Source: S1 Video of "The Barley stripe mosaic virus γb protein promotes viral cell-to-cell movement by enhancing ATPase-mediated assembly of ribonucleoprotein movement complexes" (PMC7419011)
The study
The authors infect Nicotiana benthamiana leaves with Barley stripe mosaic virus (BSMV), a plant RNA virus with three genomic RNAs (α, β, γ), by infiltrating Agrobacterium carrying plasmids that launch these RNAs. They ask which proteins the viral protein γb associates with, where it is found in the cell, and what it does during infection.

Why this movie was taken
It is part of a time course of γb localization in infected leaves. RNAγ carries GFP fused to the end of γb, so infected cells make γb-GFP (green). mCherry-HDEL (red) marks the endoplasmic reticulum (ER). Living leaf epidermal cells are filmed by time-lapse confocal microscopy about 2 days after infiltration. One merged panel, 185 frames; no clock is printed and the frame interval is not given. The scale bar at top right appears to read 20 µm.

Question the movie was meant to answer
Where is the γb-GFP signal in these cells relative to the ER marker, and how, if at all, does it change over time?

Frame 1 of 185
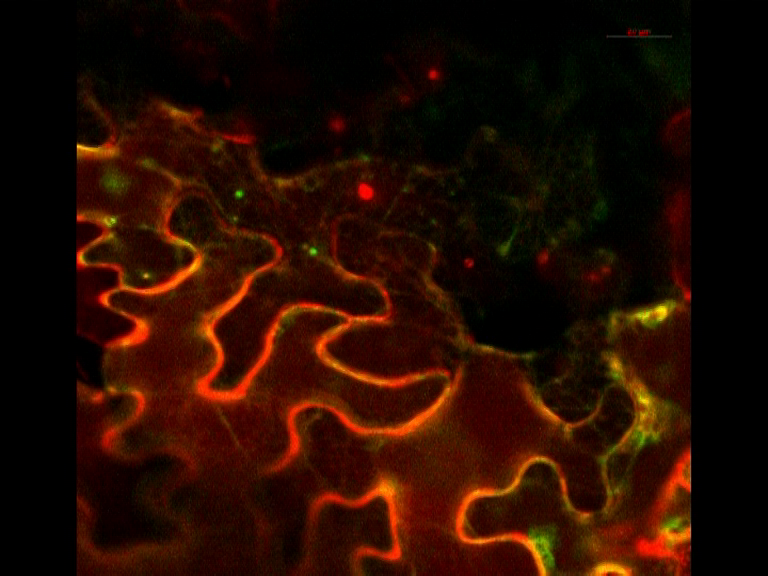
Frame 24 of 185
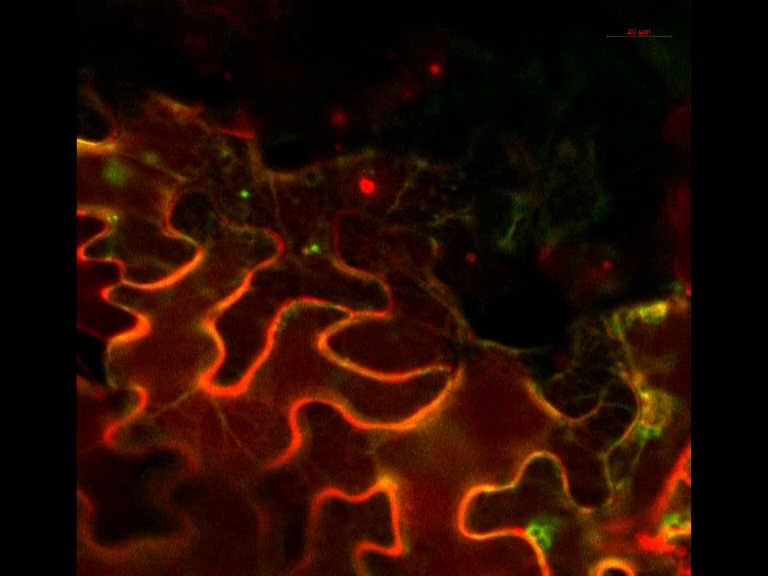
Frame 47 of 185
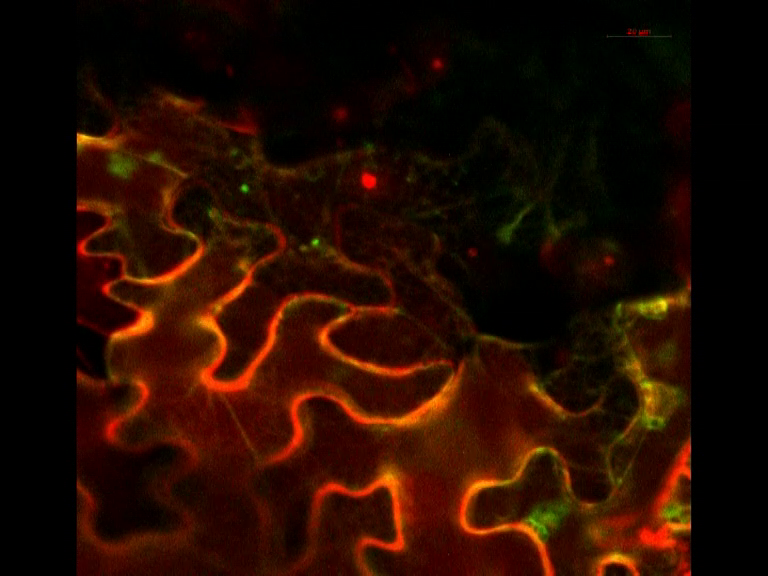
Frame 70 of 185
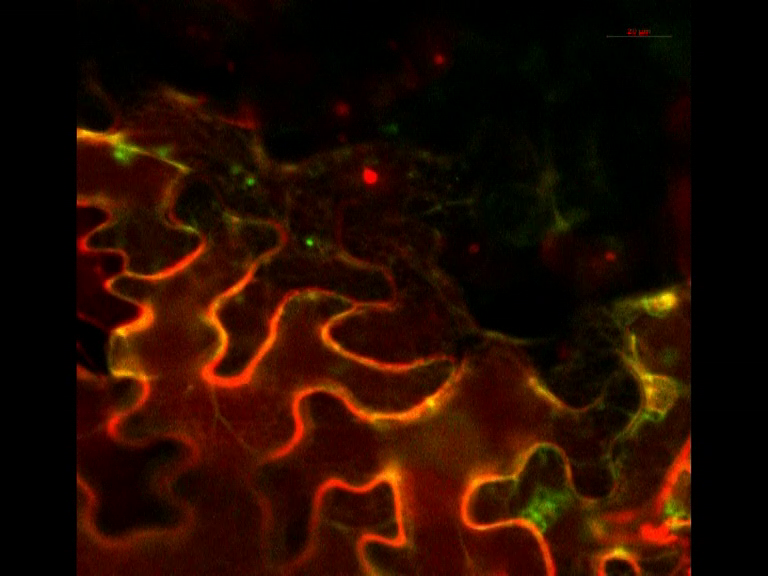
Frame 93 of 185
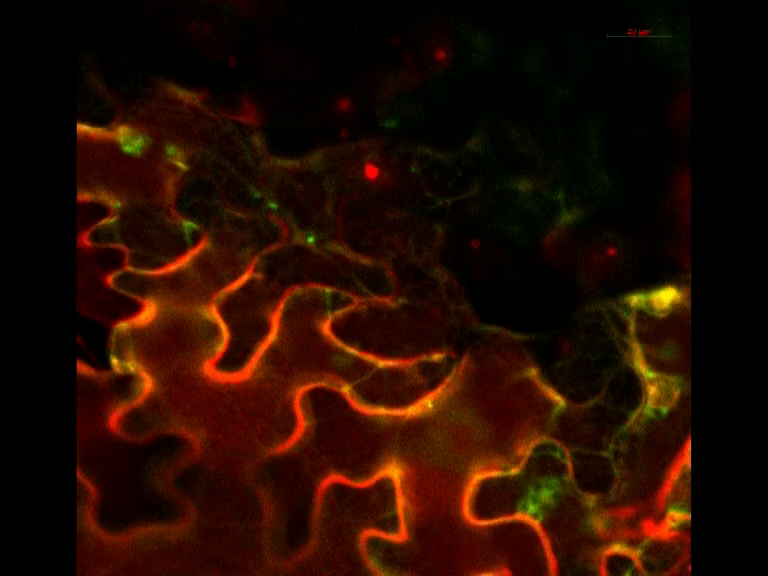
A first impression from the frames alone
Γb-GFP patches at separate sites become clusters of rounded units and rings. Seen: the upper-left patches are diffuse at frame 1, granular by about 95, and several rounded units in one cluster by 174-185. The lower-right patch shows ring outlines around 148-169, and a right-edge patch shows similar units late. These units carry little mCherry-HDEL. Known: other work places γb around plastids during BSMV replication. Inference: γb may coat organelles that are being gathered together, a possible replication or assembly site. A slow focus change could sharpen existing structures, but clump positions also change, so focus is not the whole explanation.

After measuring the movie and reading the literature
Virus protein outlines plastid-like clusters; two join once
In virus-infected leaf cells a tagged viral protein outlines clusters of small round bodies, probably chloroplasts, and in one corner of the movie two of three such bodies drift together and touch.

The first reader saw γb-GFP patches turn into clusters of rounded units and rings. The clusters are real; most of the change over time is not shown. What cannot be tested here comes first: there is no chlorophyll channel, Z-stack, free-GFP movie or uninfected control, so organelle identity and viral cause remain untested.

Joining occurred at 1 of 3 sites. In the upper left, after drift correction, a large patch moves about 56 px, against a residual drift of 3.6 px. Its distance to a small patch goes 40, 36, up to 54, then to contact, by frame 164 or 174 depending on threshold. Their summed area is conserved at the join, as expected of existing bodies meeting. A third body comes nearer, from about 65 to 25 px, but does not touch. So 2 of 3 bodies joined, once.

Several measurements speak against the original reading. The number of resolvable maxima stays at 6-9. A lower-right ring is already present at frame 5, and right-edge holes are visible from about frame 50-60. ER marker in the patches is above its surround. The large patch starts blurred, then brightens and plateaus, and local sharpness and wall widths change, so part of the growing granularity is probably motion into the focal plane.

The rings peak 6-7 px from their centre, about 4 µm across if the unreadable bar is 20 µm. One group sits beside a nucleus-like oval with an ER-positive rim. This suits small epidermal chloroplasts. The paper's Fig 2A shows a ring of chlorophyll-positive bodies lined by γb-GFP, and Fig 3B shows chloroplast rosettes outlined by the γb-TGB1 signal. On the other side, the 48-hour ER panels of Fig 2A show solid foci rather than rings, and many upper-left units look solid.

Why two bodies met is open. Cytoplasmic streaming suffices. Agrobacterium alone can cluster plastids at nuclei, as can immune signalling, and TuMV aggregates chloroplasts. The paper describes this video only as bodies moving along the ER, and its other movie is a different assay. What is left as new is one live joining of two probable γb-lined plastid groups, a new instance of a known behaviour and of low to modest interest. A Z-stack time-lapse with chlorophyll, comparing full virus, γb-GFP alone, free GFP and empty Agrobacterium, would decide it.

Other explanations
1. BSMV actively gathers plastids into a replication or assembly site. For: 1 joining event; TuMV makes chloroplasts aggregate. Against: 1 of 3 sites, 2 of 3 bodies, non-monotonic approach, clusters already present elsewhere at the start, no control. About 10%.
2. Agrobacterium or immune response gathers plastids. For: Agrobacterium GV3101 alone raises plastids per nucleus from median 2 to 5; immune clustering. Against: the strain used here was not checked, and no control shown. About 40%, compatible with the best explanation.
3. Chance meeting by cytoplasmic streaming. For: separation grows before it shrinks. Against: nothing decisive. About 50%, compatible with the best explanation.
4. Focus or tilt alone. For: initial blur, widening walls, falling upper-left red sharpness. Against: 17 µm lateral motion and joining with area conserved. About 10%.
5. Cytoplasmic γb-GFP surrounding unlabelled plastids rather than coating them. For: right-edge dark holes. Not separable without free GFP. About 35%, a variant of the plastid reading.
6. Peroxisomes or autophagic bodies. For: γb binds a peroxisomal enzyme. Against: about 4 µm size. About 8%.
7. Solid γb foci or inclusion bodies. For: solid look of some upper-left units and the solid foci in Fig 2A ER panels. Against: dark centres elsewhere. About 12%.

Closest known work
Nearest: PMC7419011 (source, opened), stills of γb-lined chloroplast clusters in the same infection. Left as new: only the live joining of two such bodies, once, with identity inferred.
PMC3656112 (opened): TuMV 6K2 at chloroplasts, then chloroplast aggregation; different virus and protein, quantified.
PMC4062310 (opened): plastids cluster at nuclei after Agrobacterium alone; no virus.
PMC5815851 (opened): live movement of chloroplasts to the nucleus in immunity; no BSMV.
PMC5397070 (opened): γb recruited to chloroplasts in BSMV infection; no live clustering in passages read.
PMC12221039 (opened): γb review; no plastid gathering in passages read.
PMC10632781 (opened): names viruses inducing perinuclear chloroplast clustering; BSMV not in that list.
PMC3529358 (opened): PMTV TGB2 at chloroplasts; summarises BSMV plastid changes.
PMC13411785 (opened): commentary on γb at the chloroplast envelope; no clustering.

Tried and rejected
Splice, saturation, bleaching. Drift as the cause of the approach: residual 3.6 px versus 56 px. More units with time: no trend. Rings only at 148-169: ring at frame 5. Strict absence of HDEL. Growth at the join: area conserved. A single exact contact frame: depends on threshold, 164 or 174. The dim right-edge body as brightness control: spoiled by a neighbouring strand. S2 as a control: different assay.

